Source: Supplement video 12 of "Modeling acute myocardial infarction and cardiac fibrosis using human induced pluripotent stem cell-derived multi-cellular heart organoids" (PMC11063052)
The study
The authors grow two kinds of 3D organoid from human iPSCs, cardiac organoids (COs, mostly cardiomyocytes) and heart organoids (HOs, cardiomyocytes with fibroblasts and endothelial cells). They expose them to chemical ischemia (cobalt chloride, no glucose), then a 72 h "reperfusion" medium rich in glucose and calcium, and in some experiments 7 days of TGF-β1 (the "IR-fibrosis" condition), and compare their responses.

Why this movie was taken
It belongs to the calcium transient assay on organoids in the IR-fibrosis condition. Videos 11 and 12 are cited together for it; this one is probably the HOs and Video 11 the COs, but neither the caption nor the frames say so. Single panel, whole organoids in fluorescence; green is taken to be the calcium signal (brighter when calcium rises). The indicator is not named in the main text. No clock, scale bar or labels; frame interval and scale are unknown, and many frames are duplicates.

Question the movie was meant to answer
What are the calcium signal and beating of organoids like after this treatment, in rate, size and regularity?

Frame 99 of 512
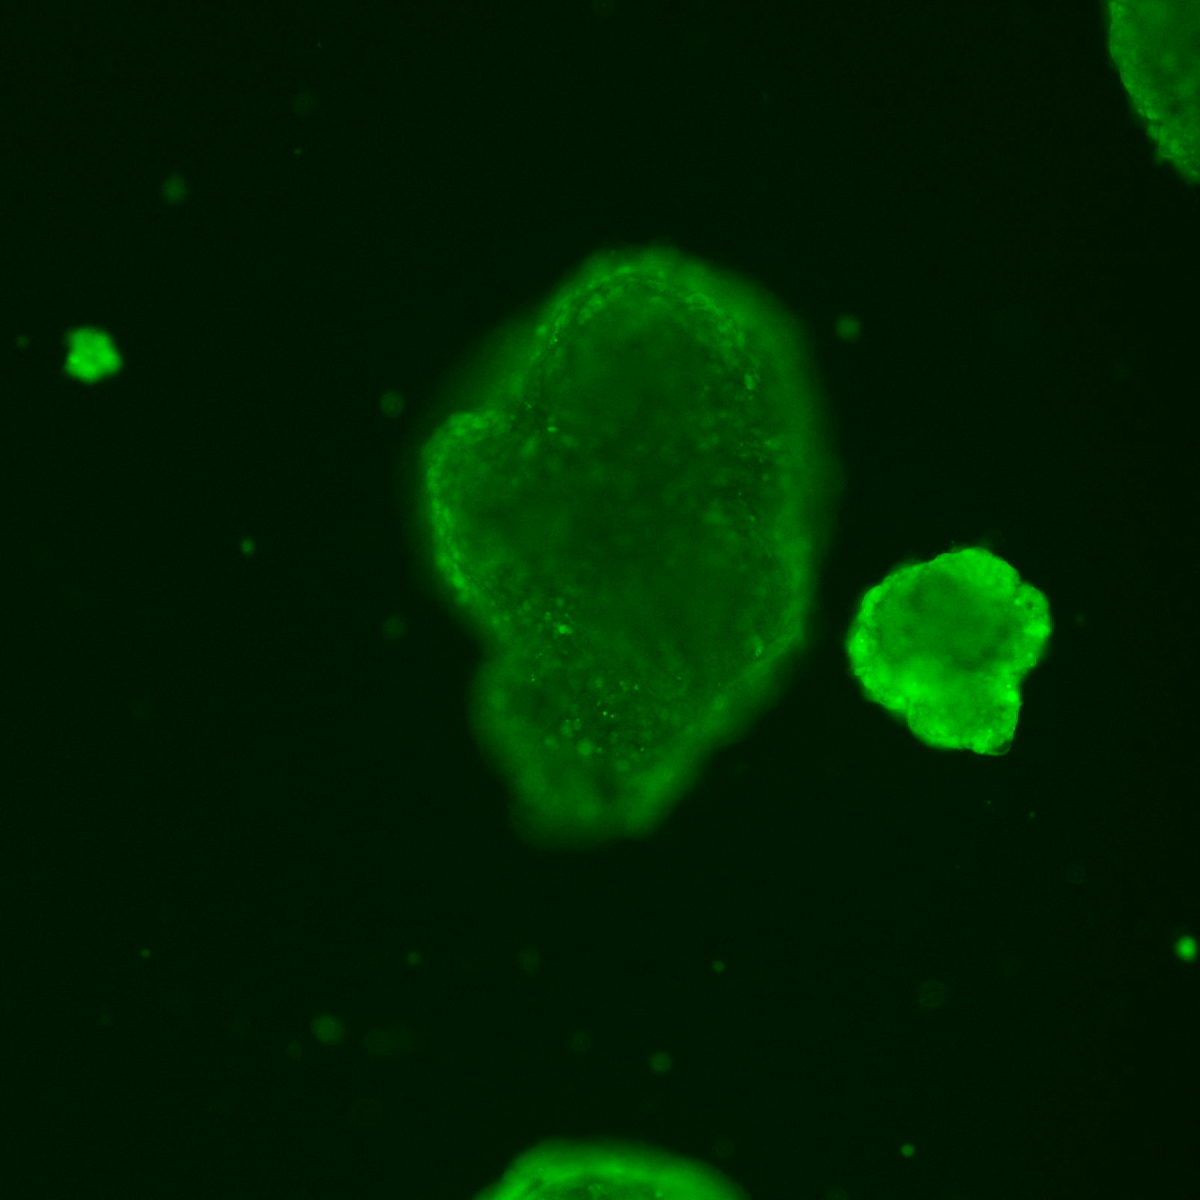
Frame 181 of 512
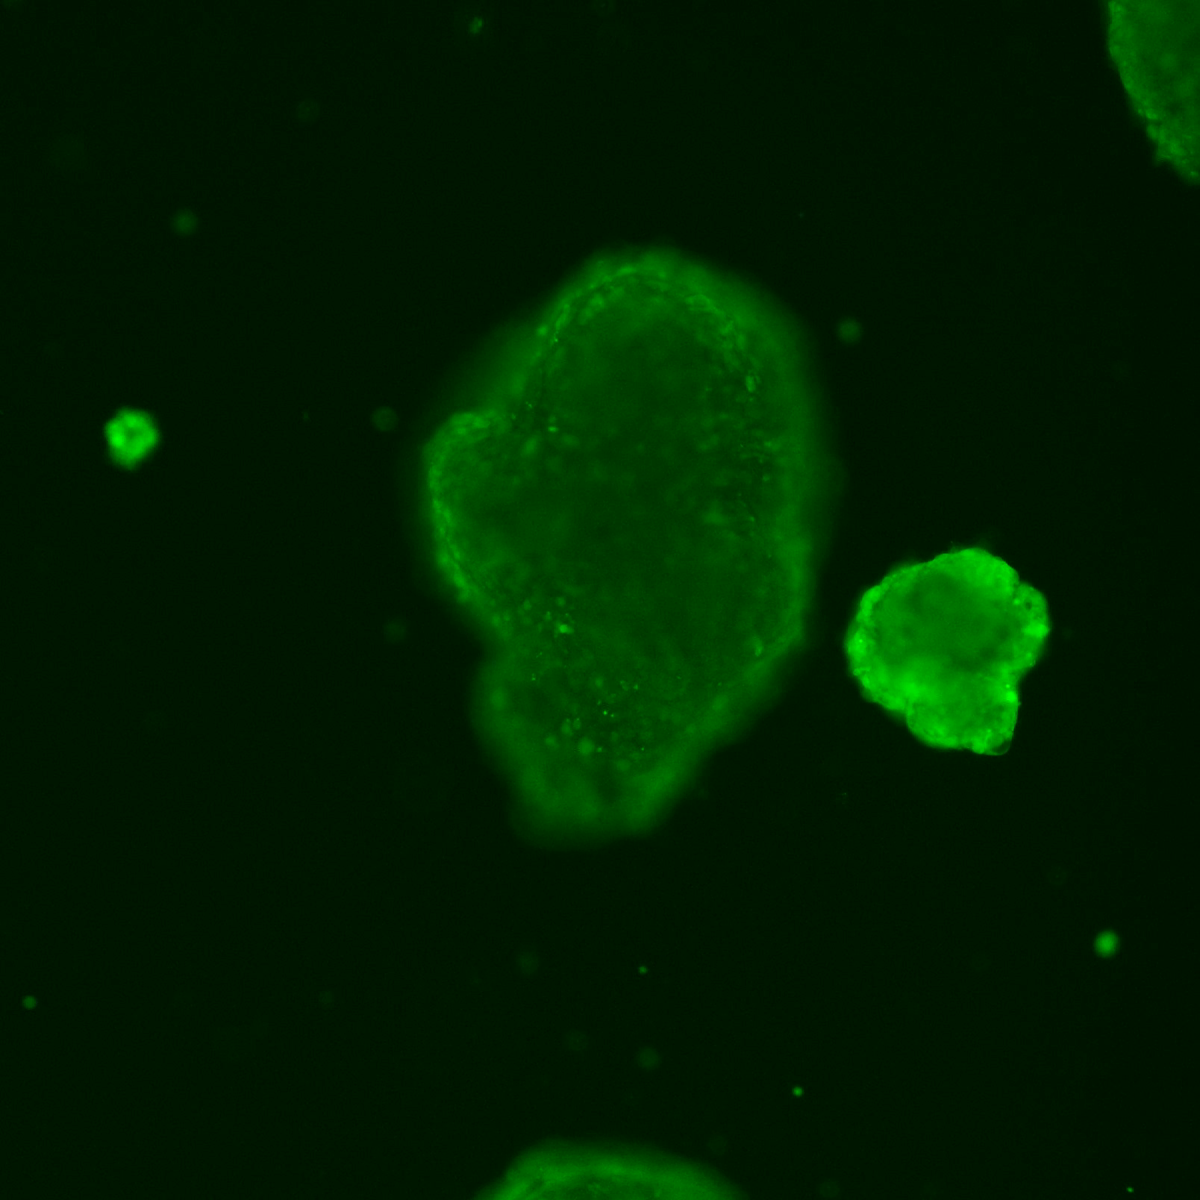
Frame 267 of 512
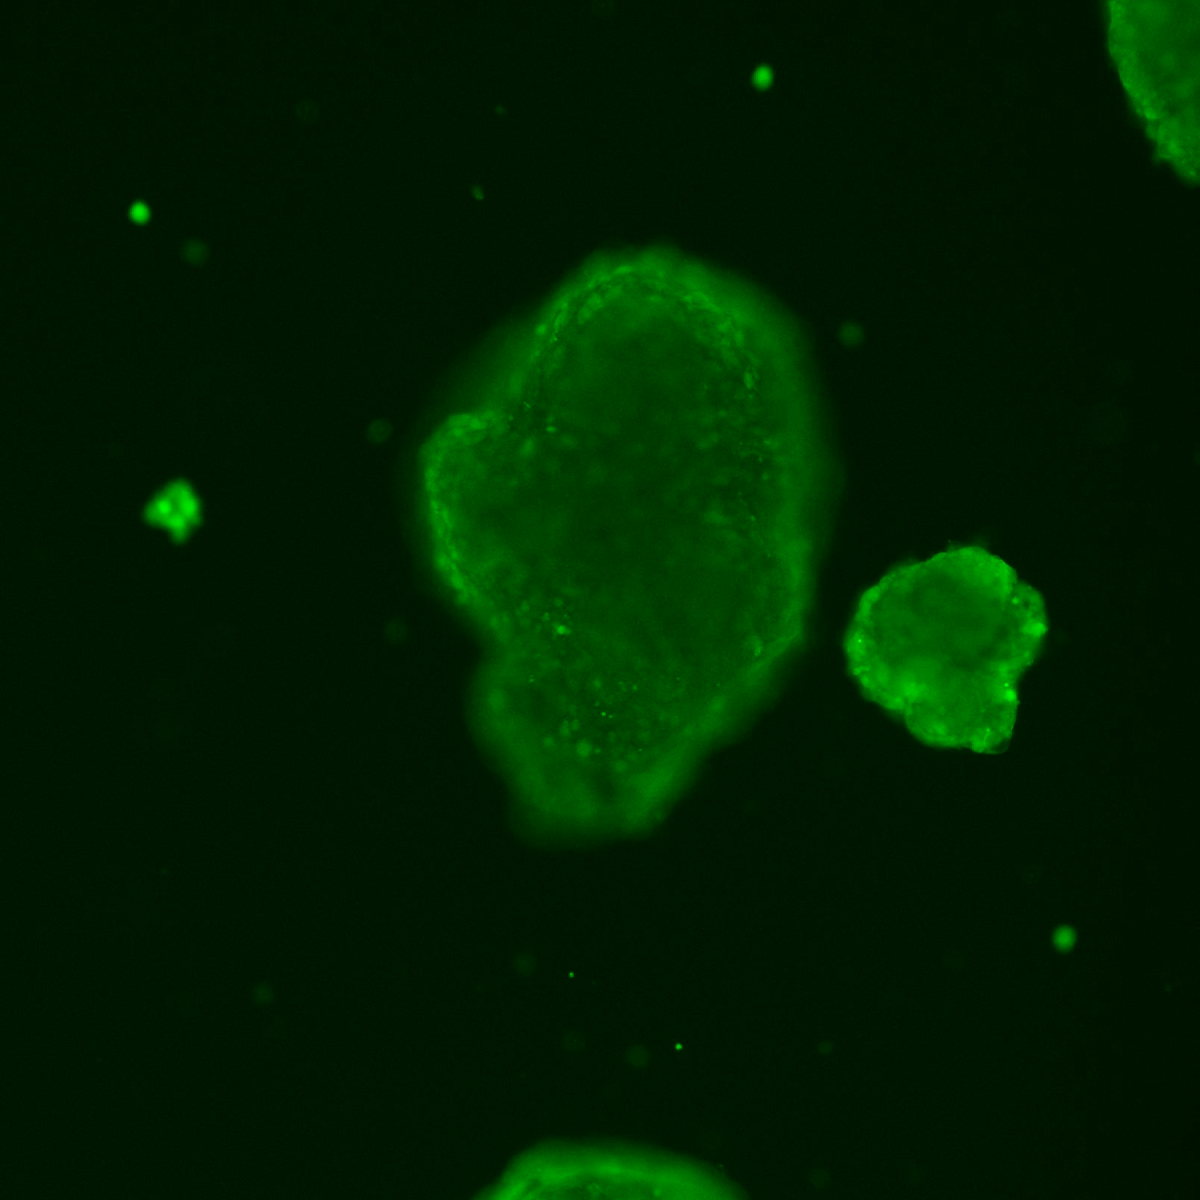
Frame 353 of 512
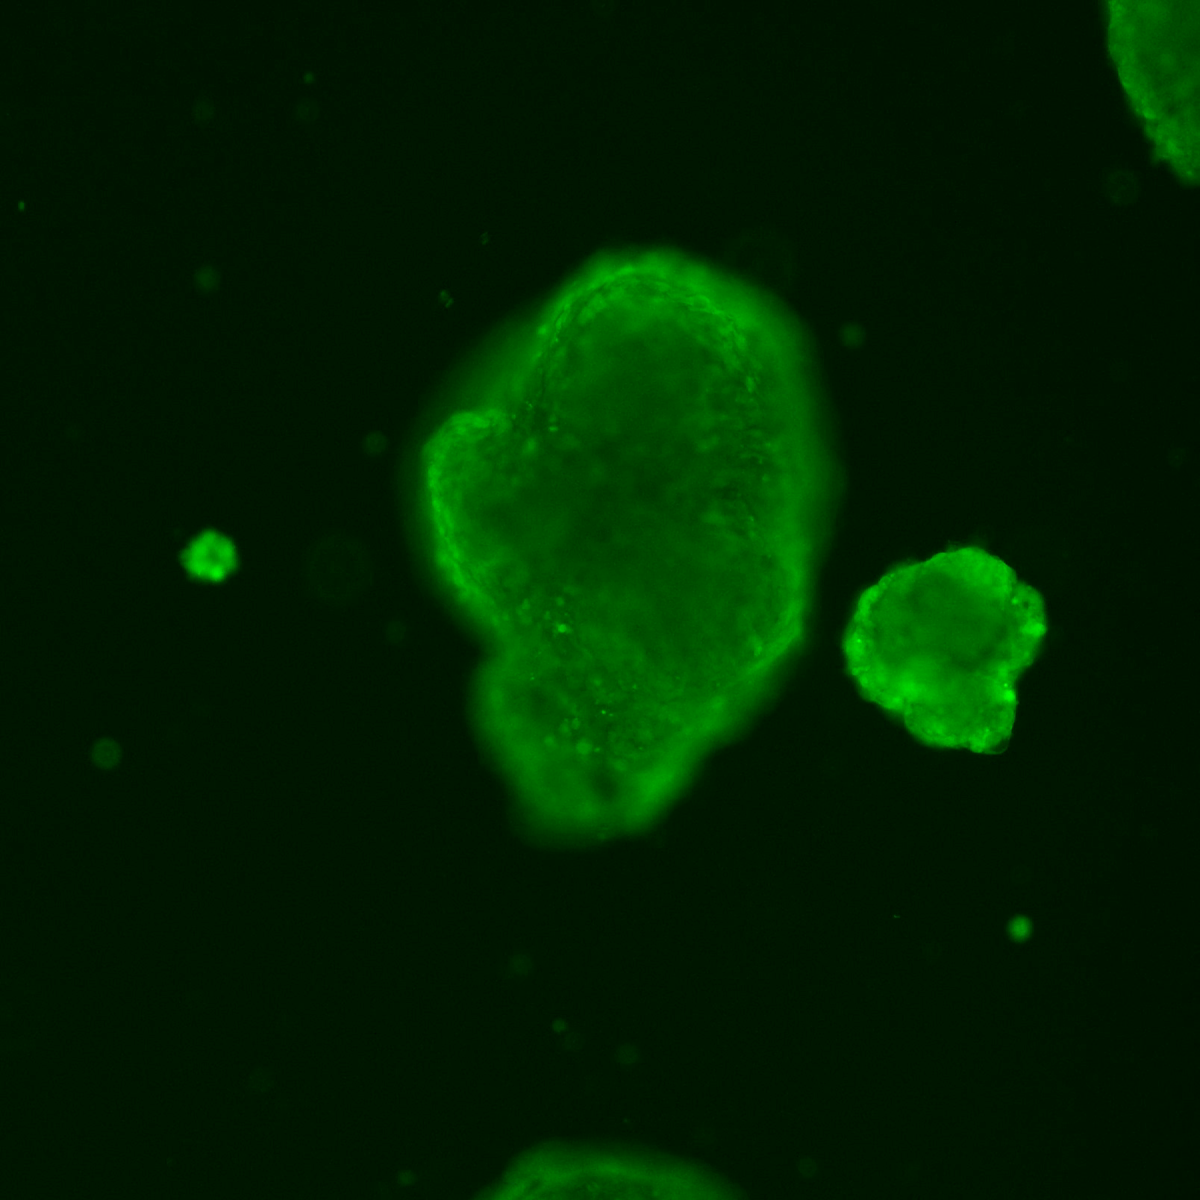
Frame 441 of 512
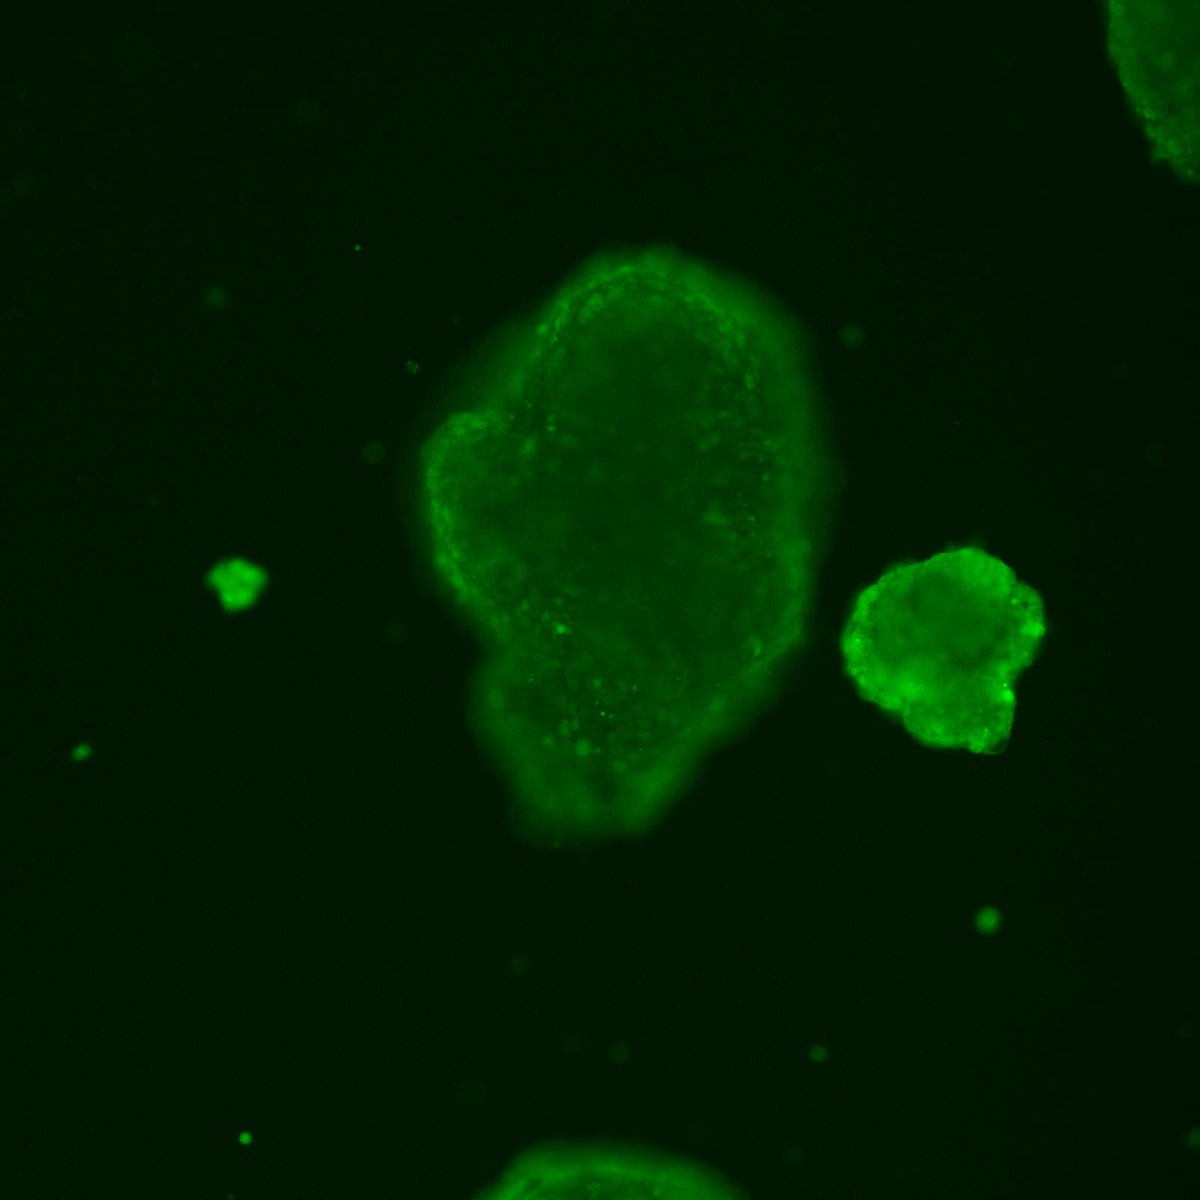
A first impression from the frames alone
The two pacemakers take longer to slip past each other late in the movie, although both beat faster. By the notes, the pair is in step near frames 50, 138, 226, 355 and 490, so the spacing grows from about 88 frames to about 130. The sheets agree on the late part: the pair is opposite around 277 to 321 and again around 409 to 441. An uneven recording clock or an equal fractional quickening of both tissues would shorten the slip interval, not lengthen it. So the rates seem to have converged, with the large organoid quickening more than the compact one. Different temperature sensitivity of the two pacemakers is the simplest biological reading. Weak coupling through fluid motion, the shared substrate or released factors is possible but speculative. The summary explained the early slips by a constant 10% difference and did not account for this. The main weakness is that repeated images after about frame 173 blur phase estimates.

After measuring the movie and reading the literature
One organoid sped up more than its neighbours
Over about 20 seconds, four lab-grown heart organoids in one dish all beat faster, and the largest one gained most, so in the first half of the movie it came to slip out of step with its nearest neighbour more slowly.

What cannot be tested comes first: there is one pair in one movie, with no timestamps, no logged temperature and no recording without the neighbour. The cause is therefore open.

What is seen is sound. The first reader noted that two unequal heart organoids, side by side but not touching, took longer to slip past each other although both were quickening. The 512 frames hold 157 distinct images. A drifting clump shows that each image belongs near the end of its hold, and timing the images that way lifted the fits of 4 of 4 organoids to R2 0.90-0.92.

On that clock the large organoid's period falls from 9.45 to 7.79 frames and the compact one's from 8.43 to 7.37. Their rate ratio falls from 1.121 to 1.056 and the slip lengthens from about 78 to 138 frames. The change is complete by mid-movie and then levels. A clock error common to both cancels in the ratio, and 40 simulated constant-ratio pairs fell by at most 0.010. In-step moments near 58, 143, 235, 354-369 and 496 match the reader's list, but a smooth fit disputes the last one.

The two organoids at the edge of the field change the reading. They too quicken, by 16%, against 14% for the compact one and 21% for the large one, which gains on all three. So this is mainly about one organoid, not a pair. The reader's statement that the large organoid quickened more is right. Its cause, different temperature sensitivity, is untested, and needs amending: published data give preparations different slopes but a fairly common stop temperature, and slope alone would leave the ratio unchanged. Warming of about 2.4 C in 20 s would also be required.

Two results favour weak coupling: a phase-dependent term that beats its null, and a compact organoid that gained slightly less than the distant two. Neither is strong, and the large organoid's gain on the distant organoids does not need coupling.

None of five other movies shows quickening of this size across the field. But 13 of 17 regular traces in them also end faster, by up to 8.4%, and one slow organoid in video 10, left out for its poor fit, by about 17%. A mild drift during imaging may thus be general, with something enlarging it here.

The paper plots only group averages (Figs 6, 7, S10, S13). Its HO beat interval of about 0.65 s is longer than that of any of these four organoids, if the file runs at 25 frames/s. Slipping of uncoupled cardiac spheroids is already described. What remains new is small and unreplicated: a 20 s average can hide a rate that has not settled.

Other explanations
(1) Clock or repeated-frame artefact: about 3%. For: 157 images in 512 frames. Against: shared clock error cancels in the ratio; constant-ratio simulation fails to give the fall.
(2) Missed synchrony between 226 and 490: about 5%. For: the smooth fit and local phase disagree after frame 380. Against: separate windows at 265-318 and 425-512 give slips of 131 and 138 frames without counting across the gap.
(3) Weak coupling within the pair: about 15%. For: a phase-dependent term improves the fit by 8.2% against a 95% null of 5.2%, amplitude about 0.04 cycle; the compact organoid also quickened slightly less than the two distant ones (14.3+-0.4 against 16.3+-0.6 and 16.1+-0.9%), the direction in which being held back would act. Against: the null ignores correlated errors; the large organoid gained on the distant two as well; no locking. Neighbour removal, the deciding test, cannot be run.
(4) Equal fractional quickening of all: rejected for the large organoid; it predicts a constant ratio and a shorter slip.
(5) Glow from the large organoid in the compact ROI: a leak term left the ratio unchanged, 1.115 to 1.051.
(6) Bleaching: brightness falls, but fits carry free baseline and amplitude.

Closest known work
PMC10098744 (opened by passages): hiPSC-CM beat rate rises linearly with temperature; slopes vary (0.026-0.16 Hz/deg, 11 experiments), stop temperature 20.7+-2.7 C. Same: preparations respond unequally. Differs: controlled temperature, no simultaneous neighbours, no slip.
PMC8313529 (opened by passages), the nearest: two non-touching cardiac spheroids at 0.86 and 1.54 Hz repeatedly overtake each other in phase uncompressed, and beat synchronously once compressed by a shared plate. Same: uncoupled neighbours slipping past each other. Differs: no change of slip interval during shared quickening.
Seen only as abstracts: PMC12900431 (phase resetting of hiPSC-CM spheroids), PMC8178324 (clusters in contact).
Left as new: a slip interval that lengthens while all organoids quicken, because one quickens more; one pair, one movie.

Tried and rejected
Timing images at the start or middle of their hold: poorer oscillator fits. Peak counting by eye: too few images per beat. Local phase through frames 380-425: unstable, slope swings from 1.5 to -0.15 cycles/100 frames. Some polynomial orders failed for the two cropped organoids (R2 0.72, 0.82), so window fits were used. Their window ratios wander (compact/bottom 1.472, 1.413, 1.407, 1.490, 1.449; top-right/bottom 1.083, 1.046, 1.043, 1.086, 1.084), more than the quoted errors allow, so the bottom organoid is the weakest comparison. Large/top-right peaks at 1.294 and ends at 1.265: the large organoid gave some gain back late. Coupling test: small gain, not trusted. Searches on light-driven acceleration and contactless synchrony found no matching report among the hits.

